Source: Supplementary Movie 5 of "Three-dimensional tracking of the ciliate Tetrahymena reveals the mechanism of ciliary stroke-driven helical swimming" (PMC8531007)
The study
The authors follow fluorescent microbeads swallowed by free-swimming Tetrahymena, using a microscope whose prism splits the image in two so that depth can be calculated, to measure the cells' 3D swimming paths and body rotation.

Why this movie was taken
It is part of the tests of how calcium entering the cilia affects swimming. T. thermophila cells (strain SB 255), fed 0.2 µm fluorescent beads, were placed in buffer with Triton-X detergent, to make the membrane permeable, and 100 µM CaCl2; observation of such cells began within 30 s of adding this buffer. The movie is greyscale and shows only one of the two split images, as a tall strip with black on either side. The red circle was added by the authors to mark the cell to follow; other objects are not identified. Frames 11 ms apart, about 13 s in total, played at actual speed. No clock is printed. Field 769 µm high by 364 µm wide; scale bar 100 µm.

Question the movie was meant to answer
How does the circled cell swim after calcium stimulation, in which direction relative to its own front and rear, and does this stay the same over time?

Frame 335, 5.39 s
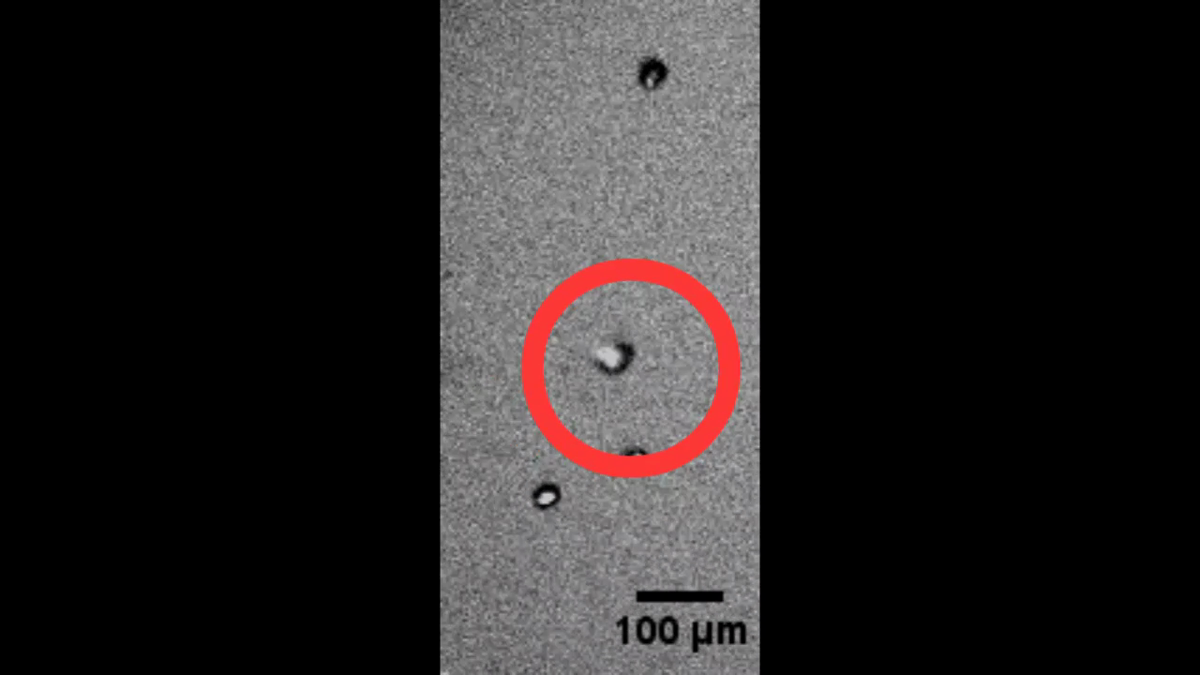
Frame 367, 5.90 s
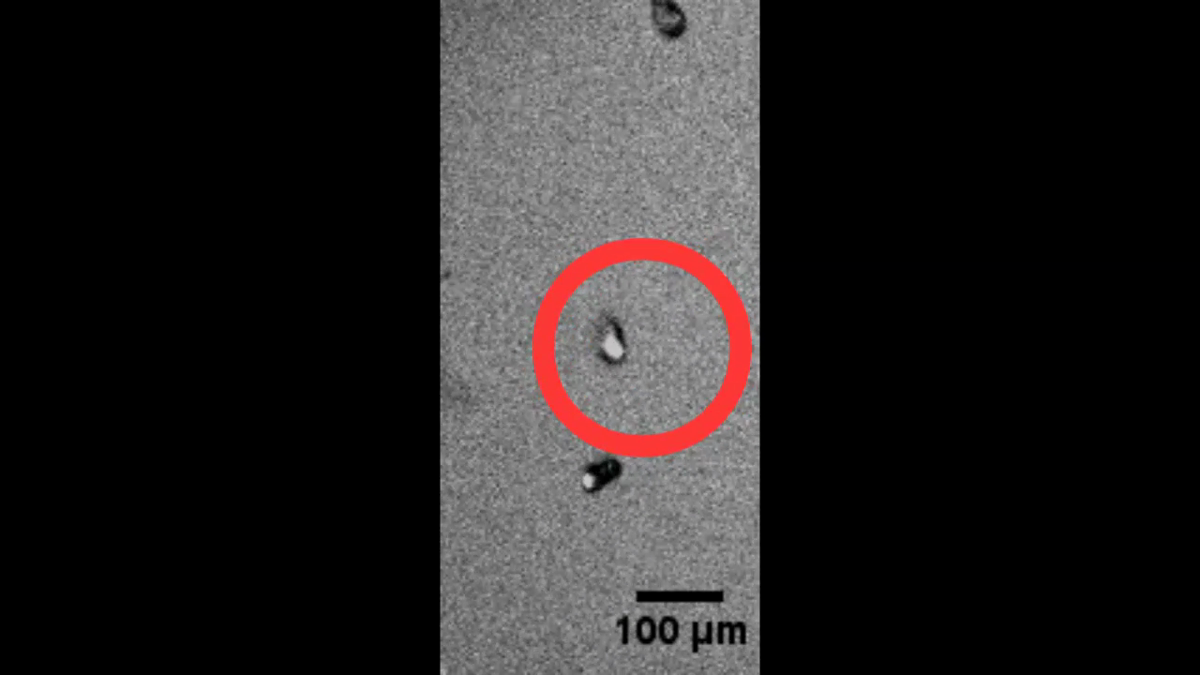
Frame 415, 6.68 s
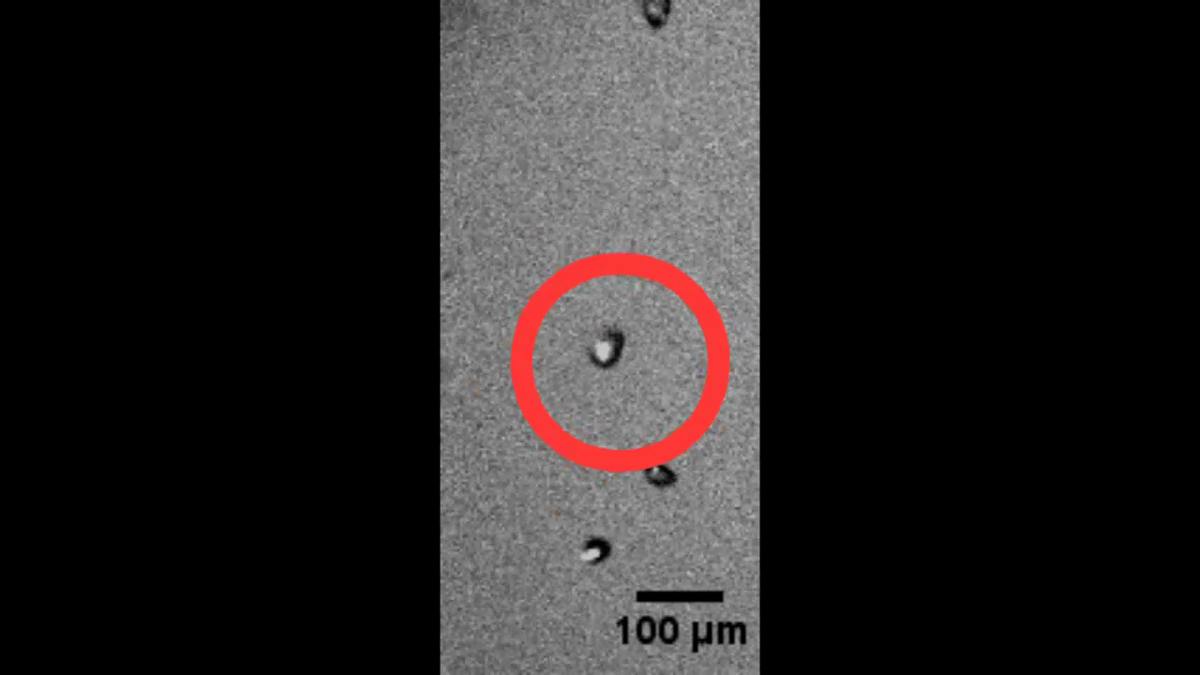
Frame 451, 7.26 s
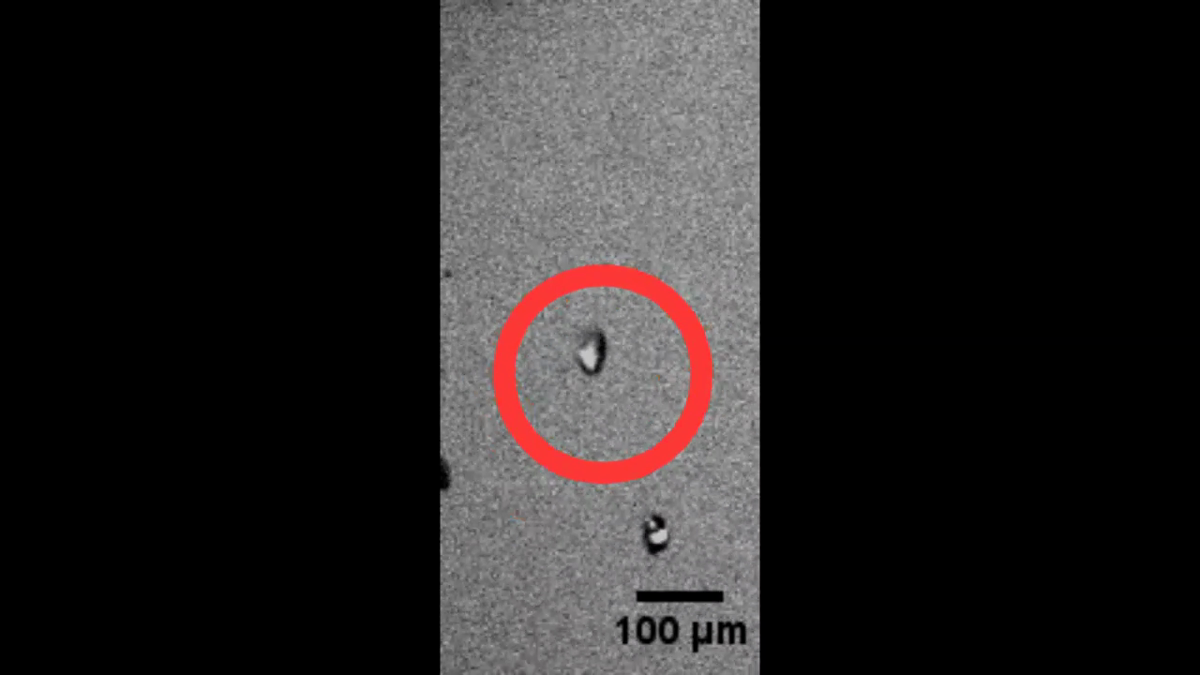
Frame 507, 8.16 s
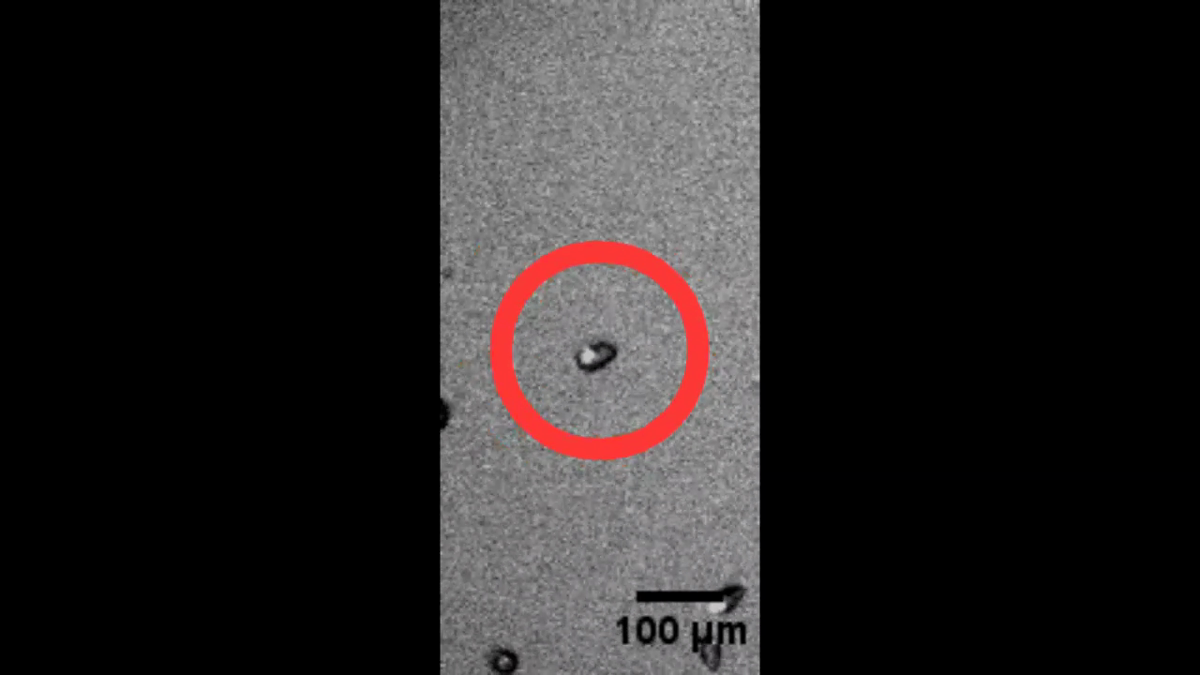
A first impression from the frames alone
Travel reverses while the order of body poses does not. The dark end goes through the same order (crosswise, end-on, up-left, upright) before, during and after the switches near 6.0 and 7.7 s. If the sense of turning is constant while axial travel flips, the helix changes handedness. That would mean calcium changes the lengthwise part of the power stroke separately from its sideways part, rather than turning the whole stroke round by 180 degrees.

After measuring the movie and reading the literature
Swimming direction flips, but body spin does not
In one calcium-treated Tetrahymena cell, travel went from forward to backward and back while the body kept going through its poses in the same order at both changes that could be read, as the source paper's own model already says.

The deciding test could not be run. The sign of rotation in depth needs the second prism image, which was not released. Movie 4 was only a partial control: neither of my measures is shown to catch a true reversal of rolling.

Within that limit the observation holds. A permeabilised Tetrahymena given calcium swims up, backs off slowly, then goes up again. Travel along its axis falls from +70 um/s to about -23 um/s and turns positive again after 7.6 s; the flip appears on an assumed axis and on the measured pose direction. Meanwhile the poses keep their order: end-on, up-left, upright, right, crosswise. Matching frames to one pose cycle, the forward order beat the reversed order in 64 of 64 overlapping windows with each of two templates, and turning ran at 1.17-1.75 turns/s through both switches. The bright-to-dark loop was clockwise in 12 of 12 cycles from 2.5 to 11.8 s.

So 2 of 3 switches in one cell support constant turning. The first, near 1.3-2.4 s, does not: the cell is blurred, its loop is nearly a line, the small area leans to the opposite sign, as does the centroid loop, and template order is at chance. The loop also narrows at 6.0 s, as a depth flip would make it, though not at 7.6 s.

Constant rotation is the best reading because a reversal should interrupt turning, and none is seen. That net lengthwise thrust flips while sideways thrust keeps its sign follows from that. That the stroke of each cilium changes angle is untested; reversal of some groups of cilia would do as well.

The source paper already says this. It counts five of 16 treated cells switching between right-handed backward and left-handed forward helices and names this movie. Fig. 2c labels both states left-handed rolling and draws arrows whose lengthwise part alone reverses. Supplementary Fig. 9b appears to show this movie from about 3.3 s, and 9c plots a track with the same sequence. The nearest other paper, on Paramecium, reports flow right of rear and then right of front, with left spiralling both ways.

What is left is small: turning without a pause at two switches in one cell. Two-bead rolling is shown for forward swimming, and I found none for treated cells, so Fig. 2c's constant rolling appears to be a model that this movie fits. A contrast with the slower switch in Movie 4 is not secure, since turning in Movie 5 also slows after 9.5 s without any switch.

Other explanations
1. Rolling reverses and a depth flip hides it (mean tilt swaps toward/away as rotation reverses). For: single view; loop narrows near 6.0 s. Against: no pause in turning, no narrowing at 7.6 s, opposite 3D handedness in the authors' track. About 10%. 2. Backing is drift. For: only about 23 um/s for about 1.3 s; bulk flow was not measured. Against: one neighbour in the blob list goes right and down, about (673,541) to (748,621) um, while the circled cell goes left and down; neighbours swim themselves, so this is weak; the authors mark a backward stretch in 3D. About 5%. 3. Only some groups of cilia reverse, so net lengthwise force flips and net torque does not. For: asynchronous reversal is proposed for Paramecium turning. Not tested here; about 25-30% as the cause, leaving the observation intact. 4. Whole-stroke 180-degree reversal at these switches: predicts reversed rotation; under 10%, excluded only as far as rival 1 is.

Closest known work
PMC8531007 (source, opened): same movie and same conclusion. PMC9946239 (opened, passages): nearest other paper; Paramecium flow about 11 degrees right of rear before stimulation and 9 degrees right of front during it, said to give left spiralling both ways; different ciliate, intact membrane, flow rather than pose. PMC12517402 (opened, passages): same group, stroke slightly left and backward in unstimulated Tetrahymena; no calcium stroke data in the passages returned. PMC8208649 (opened, passages): Paramecium background. Left as new: only that turning runs on without a pause through two switches in this one cell.

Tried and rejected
Movie 4 as a positive control: its loop sign turns positive only after 7.8 s, although the cell is already going forward in the 6.28-7.81 s cycle (+49 um/s, area still -112), and the front has swung from down to up, so screen sign is not rolling sense. The template test did not recover a reversed order there: a template from before the switch matches poorly after it (0.36-0.42) with forward/reverse near chance. In 4.8-6.3 s reverse won in 21 of 24 windows but at poor match (0.48 v 0.47). So neither measure is shown to catch a true rolling reversal. The longest Movie 4 period is 2.04 s, so zero rate was not seen there either. The first backing bout of Movie 5 was rejected as unreadable, not counted as support. The Movie 4 tracker lost the cell at about 9.7-10.3 s. Smoothed travel near the ends of the record was discarded.

